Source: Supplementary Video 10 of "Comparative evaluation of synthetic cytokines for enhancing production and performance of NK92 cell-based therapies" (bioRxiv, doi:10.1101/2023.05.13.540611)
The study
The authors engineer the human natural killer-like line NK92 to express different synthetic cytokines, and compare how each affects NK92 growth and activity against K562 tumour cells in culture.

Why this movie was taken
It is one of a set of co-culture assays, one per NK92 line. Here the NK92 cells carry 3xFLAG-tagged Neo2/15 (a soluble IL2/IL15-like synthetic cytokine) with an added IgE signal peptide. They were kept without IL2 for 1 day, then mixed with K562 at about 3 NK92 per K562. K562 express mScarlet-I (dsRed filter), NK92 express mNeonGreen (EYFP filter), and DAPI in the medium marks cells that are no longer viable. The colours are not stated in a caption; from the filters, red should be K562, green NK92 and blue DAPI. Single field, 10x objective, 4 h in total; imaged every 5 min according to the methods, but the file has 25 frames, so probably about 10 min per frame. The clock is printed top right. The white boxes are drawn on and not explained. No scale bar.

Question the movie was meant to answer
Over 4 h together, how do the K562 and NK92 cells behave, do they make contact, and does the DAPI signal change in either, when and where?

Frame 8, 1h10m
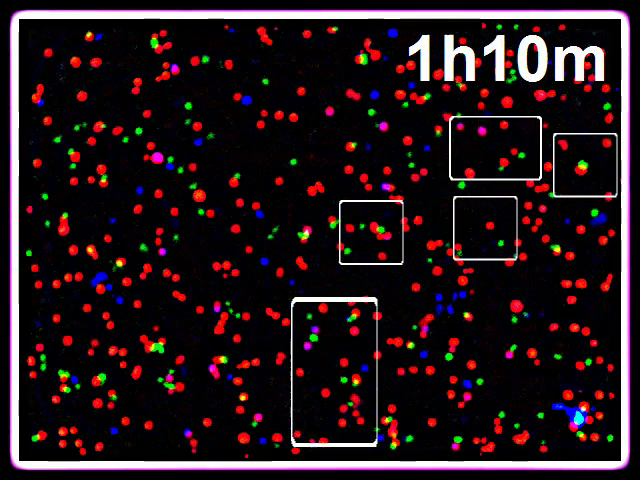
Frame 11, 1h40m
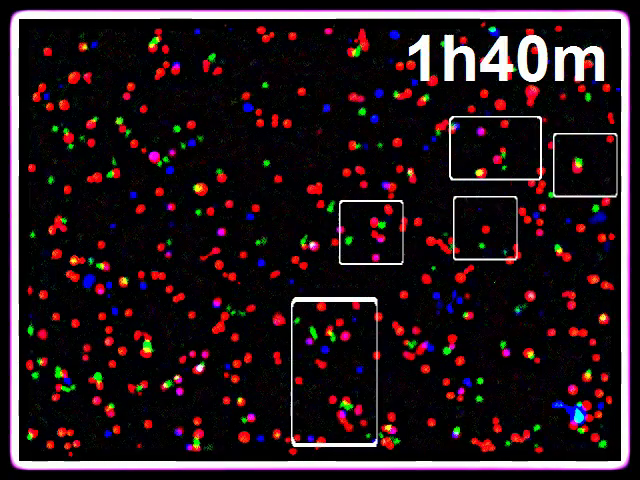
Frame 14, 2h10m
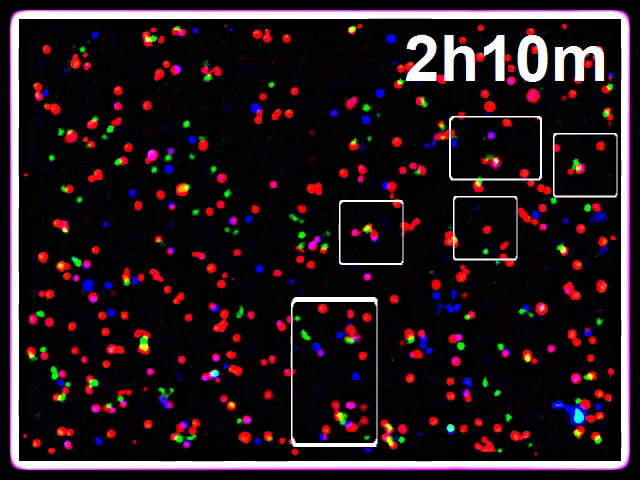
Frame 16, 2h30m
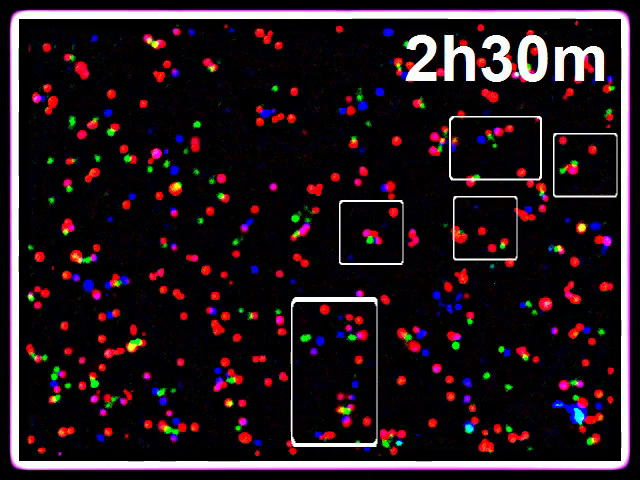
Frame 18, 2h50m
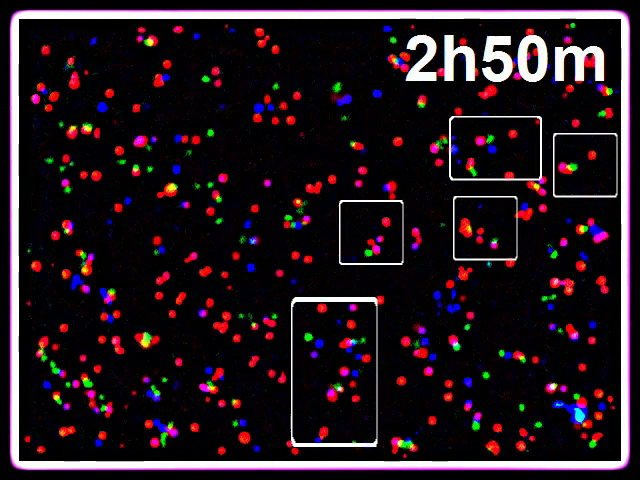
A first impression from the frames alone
A large share of K562 become DAPI-positive away from visible NK92, far above the K562-alone background. Measured in earlier notes: 31% of K562 well away from NK92 are DAPI-positive at 4h00m, against 51% of those touching one, while K562 alone stay about 99% negative. Inference: distant death is therefore NK92-dependent in some way. Candidates are delayed death after a contact that has ended, transport of dead cells away from the killer, NK92 too dim to see, or soluble or vesicle-borne cytotoxic material. It is established that membrane breach can lag the lytic hit, so hit-and-run is the leading reading. Rendering of DAPI differs between movies, which weakens the comparison.

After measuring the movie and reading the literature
Leukaemia cells stain dead without visible killers nearby
In one film of leukaemia cells mixed with killer cells, 18 of 67 leukaemia cells lying apart from any visible killer carried a dead-cell dye at four hours, but most of the killers added are not visible and some of the staining is slow dye uptake, so killing at a distance is not shown.

The tests that would decide the cause (transwell, conditioned medium, perforin loss, a label on every NK92) cannot be run on these files. What follows is a count and an inference.

NK cells normally kill by touching. Yet at 4 h, 18 of 67 K562 more than 12 px from a visible NK92 carry DAPI above 60, against 44 of 62 touching one, 1 of 125 distant cells at the start and 1 of 242 K562 in the one K562-alone field. On a common scale, 15 of 37 remain (sensitive NK92 mask) against 8 of 242 without NK92.

DAPI positivity is not always death. In the backbone control nearly all K562 drift upward in blue, near or far from NK92, though Fig. 5F shows no K562 loss with that line. In the main movie, 8 of 17 tracked K562 never within 6 px of green end positive: about two step up and lose mScarlet, five ramp slowly and keep it, and one is confounded. So the clean distant lysis is about 2 of 17, one of which had green close by.

Of five other movies, only eIL12 repeats the pattern: 33 of 148 never-approached tracks end positive. Even there, only about 5 of 12 inspected steps look clean, and distant events keep a median 91-97% of their red, so its count is inflated. Video 13 has no steps among 101 such tracks; Video 9 has none of 11, too few to be decisive.

Is it hit-and-run? In this movie 64 of 89 DAPI onsets had an earlier contact against 47% expected, so contact matters. But only 7 of 24 distant onsets had one, and 3 of 14 in tracks followed from the start. In those tracks overall, contact does not separate events from negatives (22 of 39 against 55 of 112), without matching for time. Seen, ended contact explains a minority.

The simplest reading, about 50%, is that killers or contacts are missing from the picture. About 3.1 NK92 per K562 were added; 0.44 are visible. Ten-minute frames also miss short contacts. Against it, I saw no unlabelled cell beside dying ones. Positivity does not fall steadily with distance (10 of 23 beyond 20 px), which also gives no support to material spreading from visible NK92.

Direct killing by released material stays possible at about 8-10%. NK cells do secrete perforin-granzyme particles (PMC7519227, opened), but the paper passages read test only paracrine effects on NK92. Seen: distant DAPI-positive K562, partly lysed. Untested: why. NK92 dependence rests on a single control field, and hit-and-run as leading cause is not established.

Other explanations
1) Visible hit-and-run, the first reader's lead (about 15% as main cause). An earlier contact was seen for 7/24 onsets at >12 px (thr 80; 18% of at-risk cells at that distance) and 6/18 at thr 120; 3/14 within 4 px in early tracks. No significance test was run on these. So seen, ended contact accounts for a minority; its refuting condition (nearly all with earlier contact) is not met. Contacts under 10 min are invisible.
2) Slow DAPI uptake and display scaling (about 20% as main cause; certainly a contributor). In v8 the K562 median blue rises 11 to 118 regardless of NK92 (contact RR about 1.1 at threshold 80), while Fig. 5F shows no K562 loss with backbone NK92. In v10 never-approached tracks: 3 steps, 6 ramps, 13 negative. Against it as the sole cause: many v10 K562 stay at 10-40 while others step above 200, and 15/37 remain after rescaling.
3) Diffusible or vesicle-borne cytotoxicity (about 10%). For: v11, 33/148 never-approached tracks (at least 15 frames) end positive; with the looser filter 20 of 159 are steps, mean end red 112. Against: no fall of positivity with distance in v10, v13 no steps in 101, v9 2/49 at >12 px.
4) Transport of dead cells: a few blue ghosts drift in v11; the isolated steps turn blue in place. Minor, about 5% with anything else.

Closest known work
Nearest opened: PMC7519227 (passages): human NK cells secrete perforin/granzyme B particles and vesicles after receptor ligation on a surface. Same: NK-derived cytotoxic material outside the cell. Differs: no death of untouched targets measured. PMC2980494 (opened, passages): single NK cells in microwells; the passage returned gave no lag between detachment and death. 
Abstract or search opening only, not opened: PMC9209332 (NK-92 vesicles with IL-15+IL-21 kill tumour cells; nearest by topic, purified vesicles), PMC10361042 (NK exosomes, liver cancer cells), PMC1828617 (serial killing), PMC8976335 (NK-92 serial killing including K562 by chromium release). 
Left as new: only a count of DAPI-positive K562 against distance from visible NK92 in this co-culture; no new mechanism.

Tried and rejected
Display scaling as sole cause in v10: rejected. Fixed threshold across movies: rejected because of v8. mScarlet below 60% as a scale-free death measure: uninformative, v10 never-approached 2/16 against 10/191 in K562 alone, whose red fades overall. In v11 the early-track events distant at onset keep a median 91-97% of their red (71-75% in v10), against the lysis reading for many of them; several v11 montage cells have a blue cell moving onto them, so that movie's event count is inflated. Dark-progenitor test: 6/33, weak. More sensitive green mask does not remove the excess. Caveats: one field per condition, one K562-alone field, linking errors in crowds, about 29% of the frame masked, thresholds mine.

